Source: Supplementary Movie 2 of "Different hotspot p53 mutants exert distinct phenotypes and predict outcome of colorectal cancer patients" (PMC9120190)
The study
The authors compare two common p53 missense mutations, R175H (a structural mutant) and R273H (a DNA contact mutant), in human colorectal cancer cells. In SW480 cells they knock out the endogenous mutant TP53 by CRISPR/Cas9, then stably add back one mutant, and examine gene expression and cell behaviour.

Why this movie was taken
It is one of three matching movies, of knockout, R175H and R273H cells. This one, labelled "SW480 R175H", shows knockout cells overexpressing p53 R175H, plated on plastic. It is a single grey panel in oblique contrast (transmitted white light); no fluorescent marker is shown. Red arrows were added by the authors to point out selected cells. The printed clock runs from 0 to about 24 h; the methods give one image per hour, but the file has more distinct frames than that, so the exact interval is unsure. The time between plating and the first frame is not stated. Scale bar 50 µm.

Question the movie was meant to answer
How do the shape and appearance of cells expressing p53 R175H behave over 24 h of culture?

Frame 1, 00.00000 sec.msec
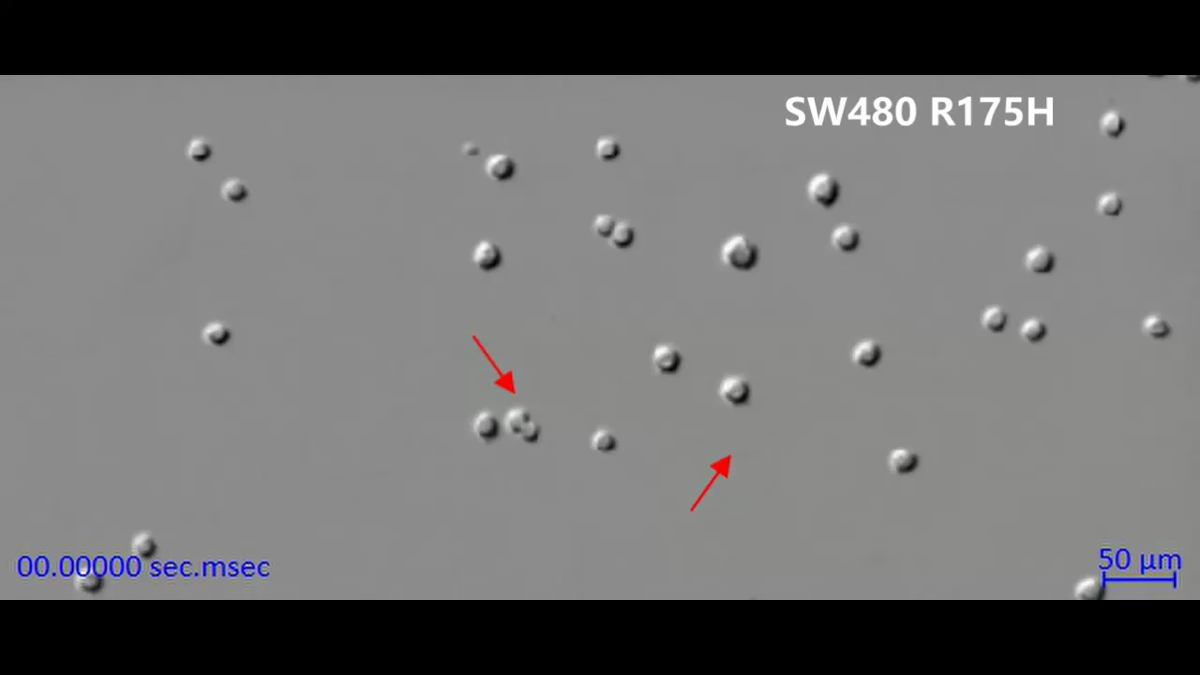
These are SW480 cells, a human colon adenocarcinoma line, with their endogenous mutant TP53 knocked out and p53 R175H stably added back. Wild-type p53 binds DNA as a tetramer to control genes for cell-cycle arrest, death and metabolism. From other work, R175H disturbs the zinc-binding region and unfolds the DNA-binding domain, whereas R273H largely keeps the fold but loses a DNA contact. Either protein can accumulate and alter transcription through other partners, so the experiment asks whether R175H gives these cells a characteristic shape and behaviour.

On plastic, adherent cells normally use integrins to grip adsorbed serum proteins, then build adhesions and push out actin-driven lamellipodia, flattening as they spread.

That spreading has not visibly begun. Nearly every cell is a compact sphere roughly 15–25 µm across, with strong relief and no lamella or protrusion, so cortical tension probably still dominates over adhesion. Such uniform rounding suggests recent plating from suspension; mitosis is unlikely in all cells at once, and the smooth outlines give no clear sign of widespread death. Most cells sit alone, with a few touching pairs, including one by an arrow, which could be sister cells or chance neighbours. Contrast alone cannot show how firmly they are attached.

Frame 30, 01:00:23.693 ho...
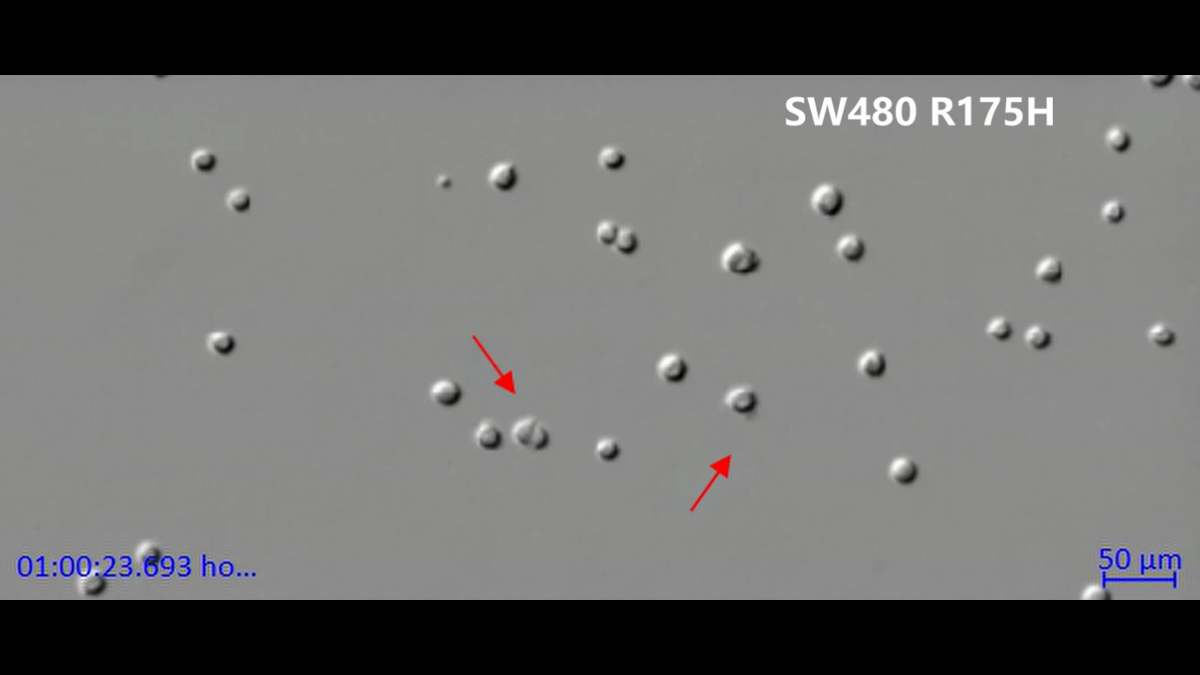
After an hour the cells are still mostly poised before spreading: nearly all remain compact spheres, so adhesion has not yet overcome cortical tension. The first departures are small. The cell by the lower arrow has become slightly oval, with a faint ragged margin on one side, possibly an early protrusion or bleb. The large central cell has also elongated. In the pair by the upper arrow, the partners now meet along a broader, straighter border, as if pressing together; cadherin-based adhesion could do this, but late division or simple repositioning is also possible.

Attachment seems to vary. Most cells keep their mutual positions, the common displacement being stage drift, yet one isolated cell has left its place and a round cell now sits beside the marked group. It may be the same cell, carried roughly 100 µm by the medium while barely attached, though the hour-long gap hides its path. Nothing here can yet be attributed to R175H.

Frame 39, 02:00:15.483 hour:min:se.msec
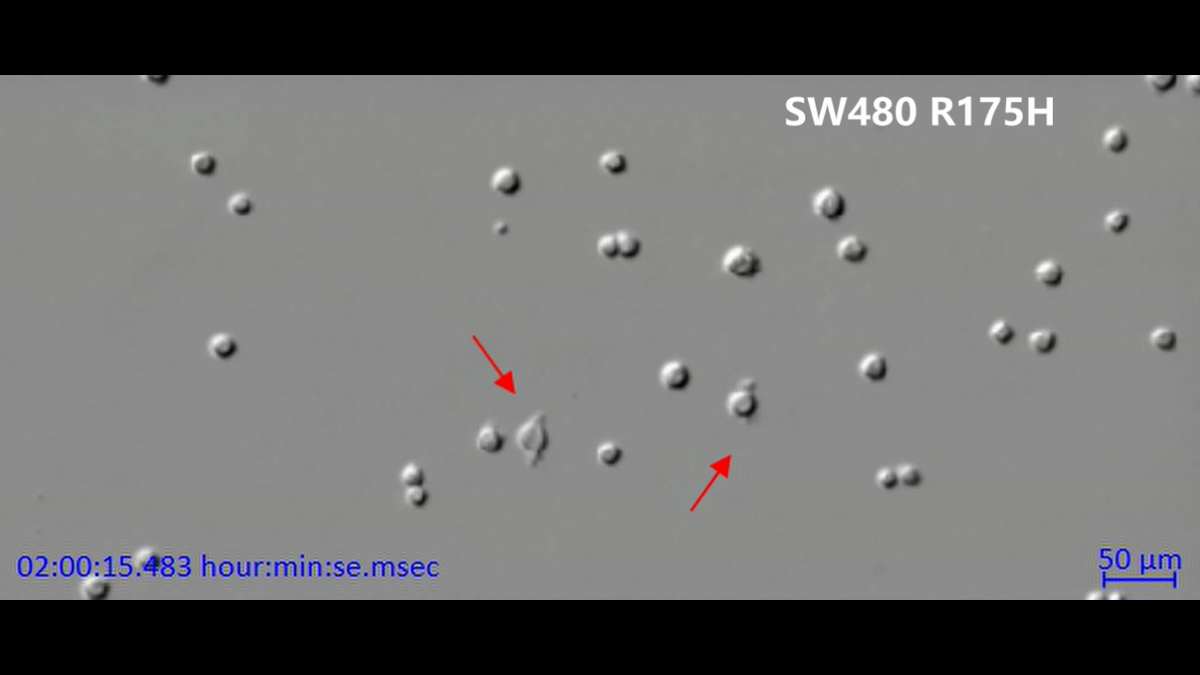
Spreading has now clearly begun, but only in a minority of cells. At the upper arrow, the former doublet takes on a single diamond outline with lower relief and two opposed, tapering protrusions, about 40 µm tip to tip. Actin-driven extension anchored by new integrin adhesions probably pulls it into this bipolar form. A lengthwise groove still divides a rounded lobe from a narrower strip beside it, in line with the border between the partners at 1 h, so two cells pressed side by side and stretching together are likelier than one cell, although a fold in a single cell could look similar.

The lower-arrow cell keeps a round body but has pushed out a ragged process on the side away from the arrow; a bleb remains possible. Most others are still spheres, so adhesion is maturing at different rates.

One large sphere at the lower right has been replaced, almost in place, by two smaller touching cells, as expected from division. Another large sphere is gone, and a small doublet lies about 70 µm away: possibly division plus drift, or a new arrival. The hourly gap hides both events.

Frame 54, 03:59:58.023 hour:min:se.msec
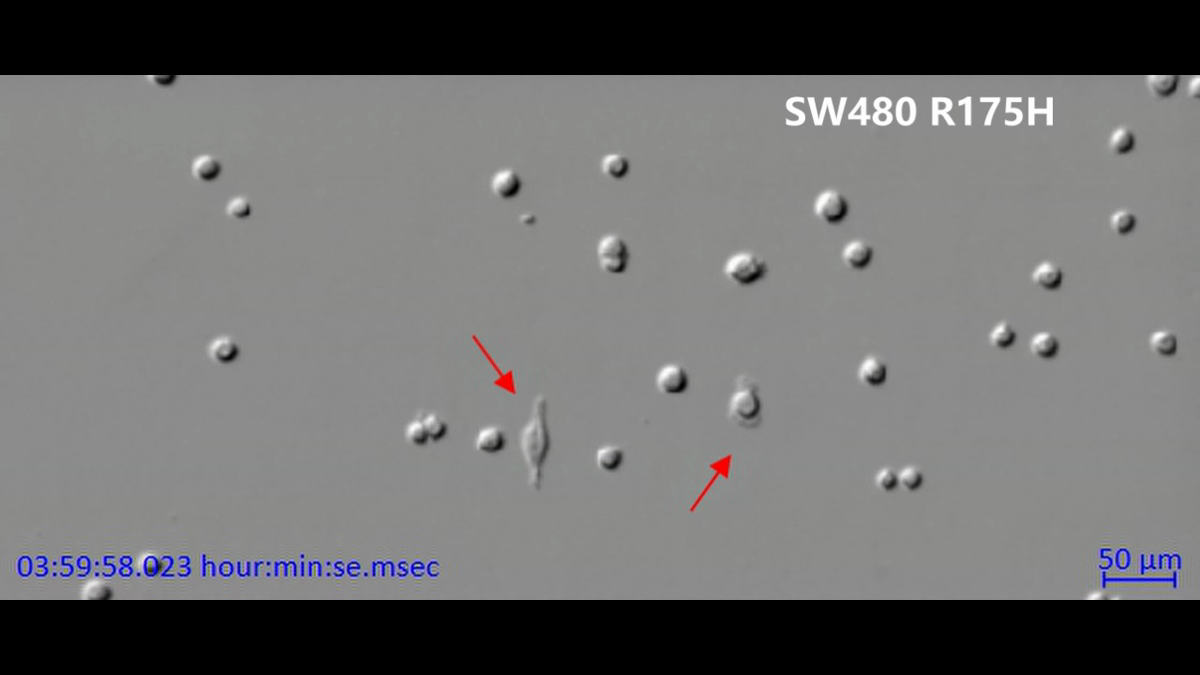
The cells at the upper arrow continue to polarise along one axis: the two opposed processes lengthen from about 40 µm tip to tip to roughly 53 µm at 3 h and 62 µm at 4 h, while the body narrows and stays low in relief. The outline is now a continuous spindle, but two cells stretched side by side would give the same outline as one, so it does not settle the number. Microtubules and actin probably extend the processes, with adhesions near the tips resisting contraction.

The lower-arrow cell is less committed. At 3 h it shows a thin second process, which is gone by 4 h, leaving a shallow, lamella-like fringe at opposite ends of a still rounded body. Such extension and withdrawal suggests probing without stable adhesion, and makes a simple bleb less likely.

Most other cells remain spheres. One touching pair turns about 90° almost in place, and another seems to shift some 40 µm and reorient, so these partners probably hold each other more firmly than the plastic. In the matching knockout movie the cells are likewise nearly all round at 4 h, so slow spreading is not evidently an effect of R175H.

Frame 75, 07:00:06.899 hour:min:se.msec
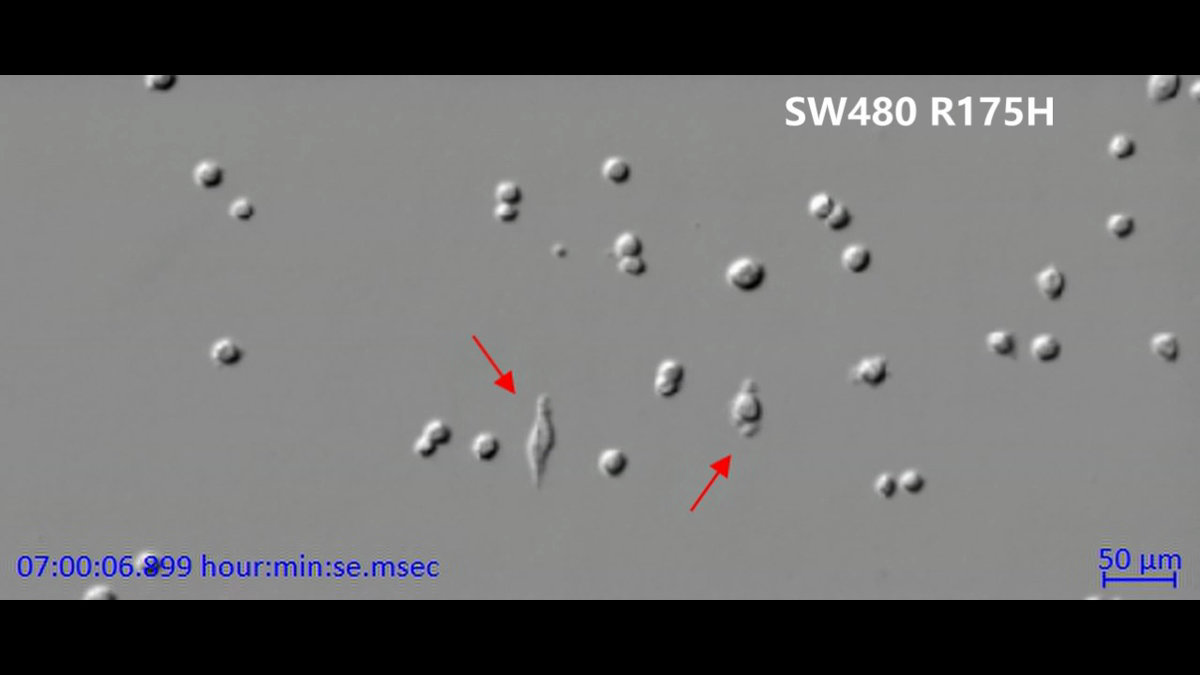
Cell division is now the main event: the cells keep cycling although most have barely spread. Between 6 and 7 h, three large isolated spheres are each replaced, in place, by two smaller touching spheres, as expected when cytokinesis splits one volume. Hourly sampling misses the furrows, but chance arrivals at three sites are unlikely. Many adherent cells need anchorage to pass G1, so these cells were probably committed before plating or are less anchorage-dependent, as tumour cells often are. The large central cell also rounds up and gains relief, possibly entering mitosis.

Spreading advances slowly. The upper-arrow spindle stays near 60–65 µm, suggesting extension and contractility are roughly balanced, while one tip becomes knobbly. The lower-arrow cell changes its short processes hourly, then by 7 h has one at each end, about 40 µm overall. Two unmarked cells begin to follow, one becoming diamond-shaped, the other ragged-edged. A touching pair near the spindle keeps turning, so its hold on the plastic remains weak.

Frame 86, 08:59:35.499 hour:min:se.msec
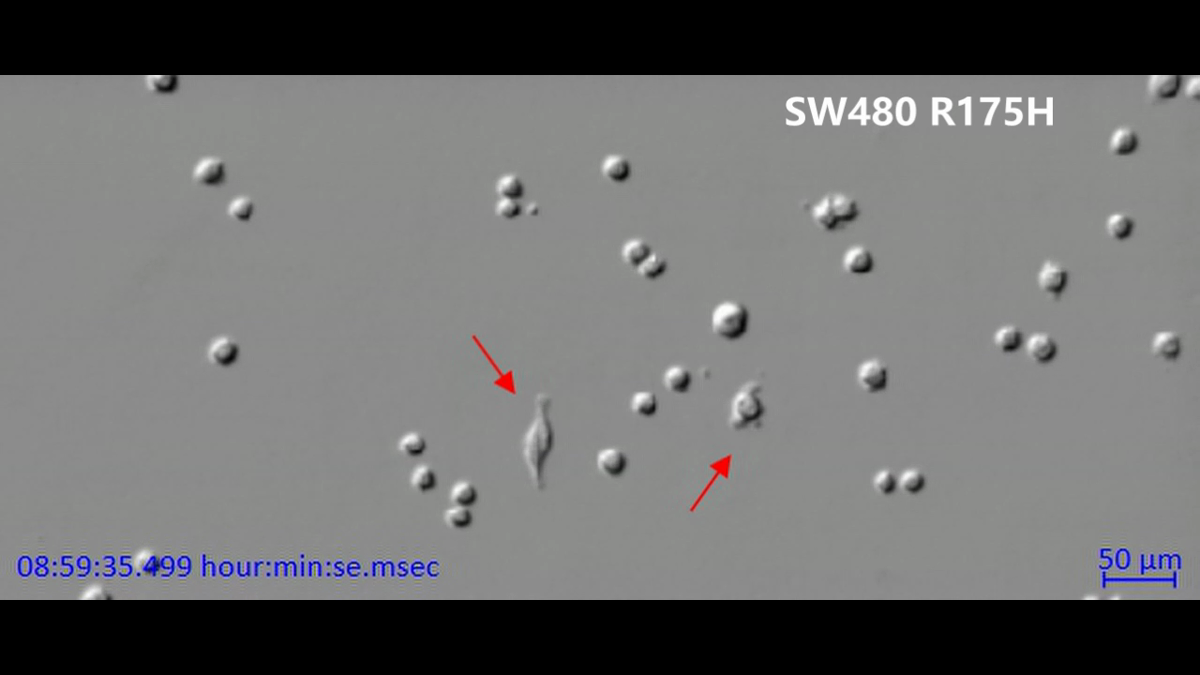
Spreading stalls and partly reverses, while cell–cell contacts prove temporary. The lower-arrow cell gives up its bipolar shape, fanning out a broad ragged margin by 8 h and then reshaping it into short curved processes, so its adhesions probably still turn over before they mature. Of the two followers I noted, the ragged cell has rounded up again and the diamond-shaped one is more compact, so that advance was not sustained. Only the upper-arrow spindle holds its axis, still near 65 µm.

Two touching pairs separate between 8 and 9 h, their partners ending about 25–30 µm apart, which weakens my suggestion that such contacts are firm; passive drift or active crawling could part them. A nearby sphere shifts about 40 µm by 8 h and is then replaced by two smaller cells, probably by division. The large central cell stays round and undivided but moves about 30 µm, so it may be in prolonged mitosis or simply poorly attached. Another pair grows ragged, through either protrusion or blebbing.

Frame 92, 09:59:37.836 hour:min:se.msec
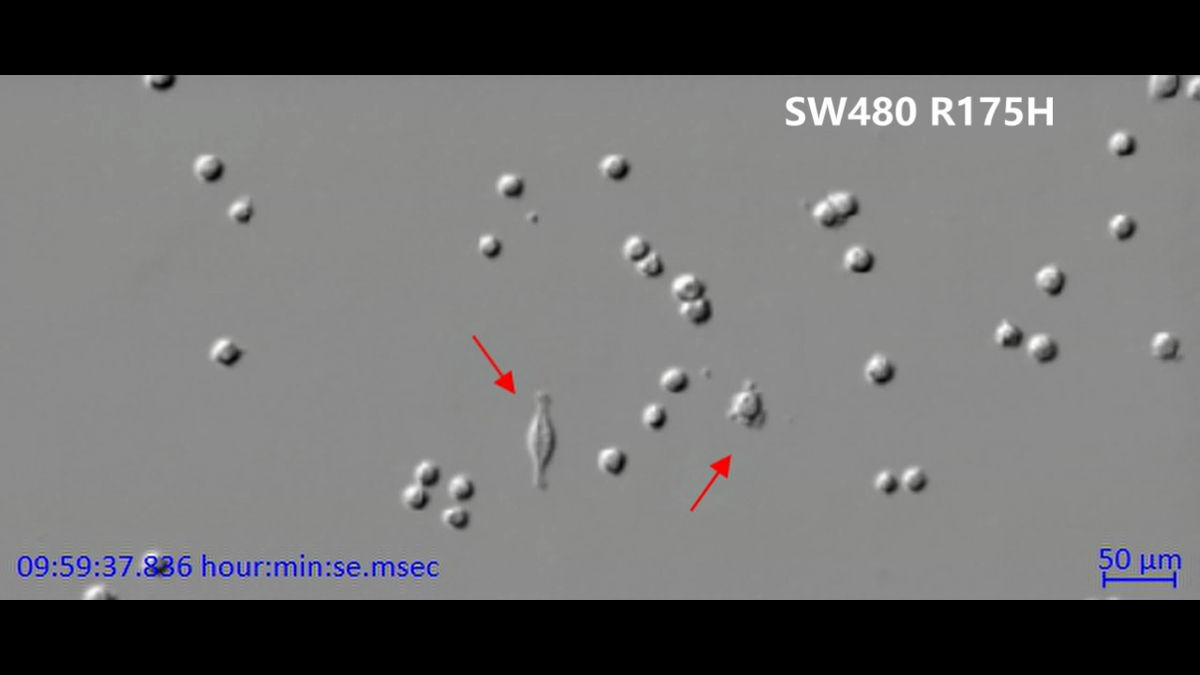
The large central cell has probably finished dividing, with the cells still dividing while barely attached. Its roughly 25 µm sphere is gone, and two touching spheres of about 20 µm lie some 35 µm away. Their combined volume is close to the original's, which favours the mitosis I suspected over simple poor attachment, although the hourly gap hides cleavage and the displacement.

Cell–cell contacts keep changing. One touching pair in the upper field parts to about 45 µm, with one partner staying put while the other moves about 30 µm. In the lower-left group, one separated pair has drawn closer again. Without visible protrusions on these spheres, passive drift is at least as likely as crawling.

The upper-arrow spindle keeps its length near 65 µm but straightens, its ends now blunter, perhaps small lamellae anchored by adhesions. The lower-arrow cell still remodels a scalloped margin without regaining an axis. The ragged pair smooths into two spheres, showing that its surface activity was reversible.

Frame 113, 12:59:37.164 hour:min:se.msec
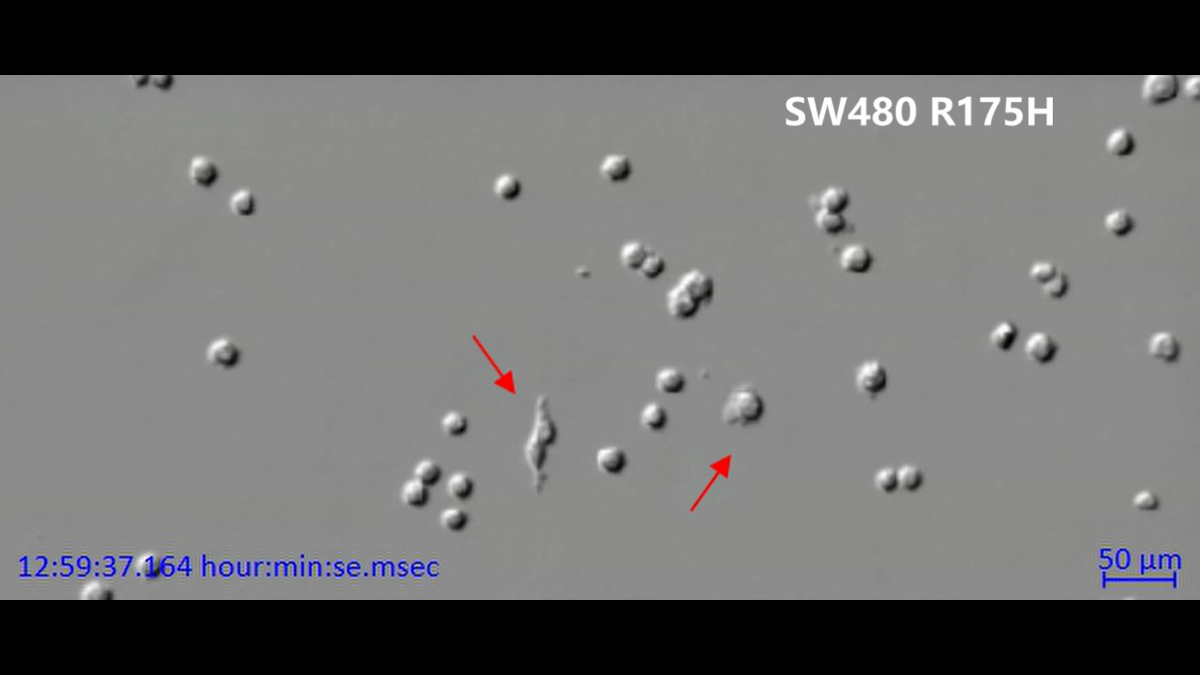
The population splits further between a few gripping cells and many loosely held ones. Near the upper field, the mobile partner of the separated pair appears to leave, travelling about 50–70 µm each hour and curving past the spindle to the edge of the lower-left group. It stays round without visible protrusions, so passive transport remains likely, though the gaps could hide crawling.

The lower-arrow cell extends a flat lobe by 11 h, withdraws it by 12 h, and then keeps a broad fan on another side, probably a lamella whose newer adhesions hold better. The upper-arrow spindle stays near 65 µm, but its smooth body breaks into separate bulges: by 12 h a rounded lobe sits low on one flank of a narrower strip, and at 13 h two bulges lie on opposite flanks, staggered along the axis. Two cells sliding or contracting independently side by side would explain this well; contractility shifting cytoplasm or nucleus within one cell remains possible.

The central pair, probably the daughters noted at 10 h, repeatedly reorients yet remains joined. On the right, another large sphere is replaced in place by two smaller touching cells between 12 and 13 h, probably another division without visible spreading.

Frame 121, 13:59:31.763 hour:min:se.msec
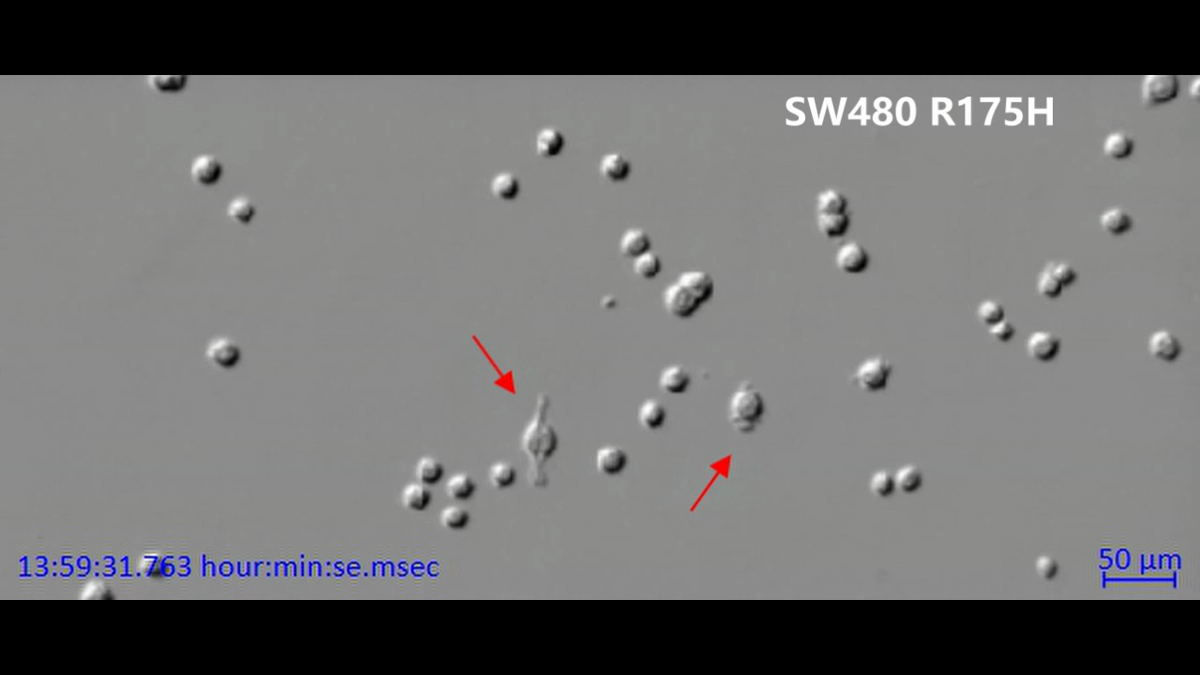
The spread cells lose part of their flattened form, showing that adhesion to the plastic still has not won against contractility. The lumpy body at the upper arrow gathers into a raised oval about 20 µm wide, while two thin processes still span roughly 60 µm. Cortical actomyosin probably pulls cytoplasm inward while adhesions near the tips hold. A lengthwise groove splits the oval into two lobes lying side by side, which suggests two cells rounding up together; early mitotic rounding of one cell could also raise the body, but would not by itself explain the groove, so the next hours matter. The lower-arrow cell withdraws its broad fan and keeps only scalloped fringes at opposite ends, so I was wrong to suggest that those adhesions held better. An unmarked cell to its right puts out short points, a modest sign of new protrusion.

At the right, a sphere is replaced nearly in place by two smaller touching cells, probably another division. The mobile round cell travels about 50 µm to lie between the spindle and the lower-left group, and another round cell appears in the upper field. Neither shows a lamella, so passive transport remains likely.

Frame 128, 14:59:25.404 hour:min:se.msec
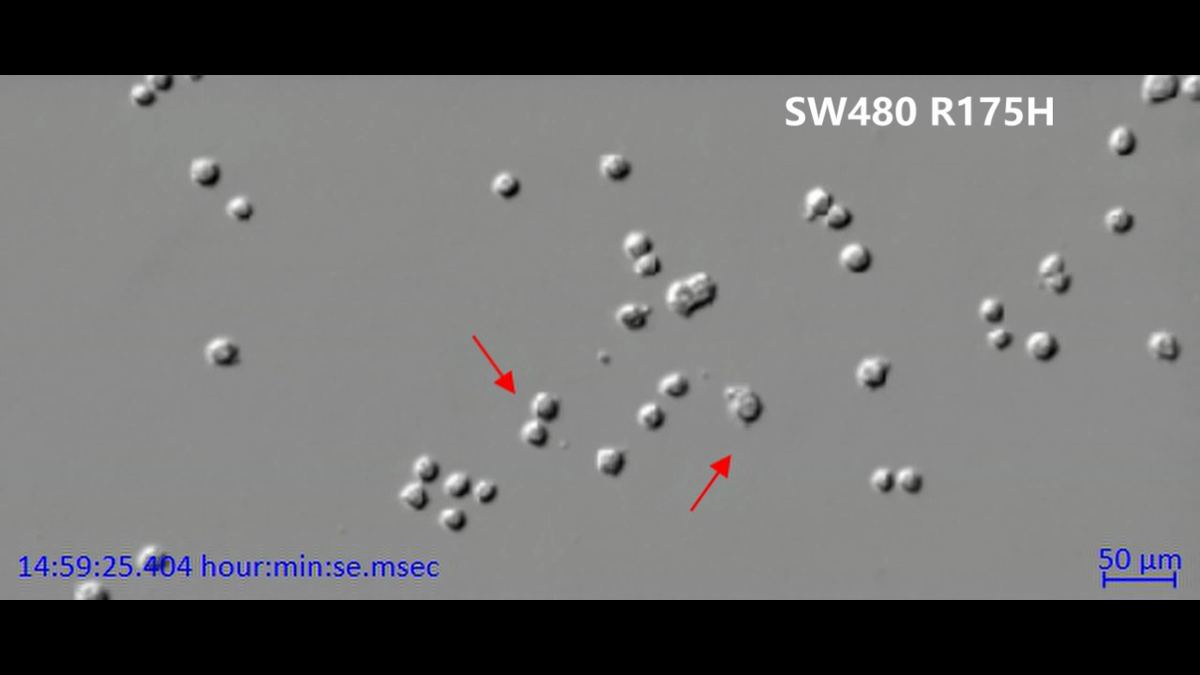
The upper-arrow spindle comes apart into two rounded cells, more probably the separation of two cells that had lain side by side than a division. The oval body and long processes are gone, and two touching spheres of about 19–20 µm lie along the former long axis. Each is about as large as the spheres elsewhere that were about to divide, whereas newly formed pairs in this movie have partners nearer 15–18 µm, and the twin bulges and groove of the past three hours already suggested two bodies. Division of one unusually large cell cannot be excluded, because the hourly gap hides the event. In other cells, partial loss of adhesion alone lets actomyosin round up interphase cells, with a shape change resembling mitotic rounding (PMC10165398), so the most stably spread form could round up without mitosis.

The lower-arrow cell swaps its opposed fringes for one ragged, bumpy lobe, either a new protrusion or blebbing. The central pair stays joined but grows lumpier, suggesting cortical activity without spreading.

A round cell leaves the upper field and another appears beside the central pair. If they are the same cell, it moved about 130 µm, too fast for ordinary crawling, so drift is likelier.

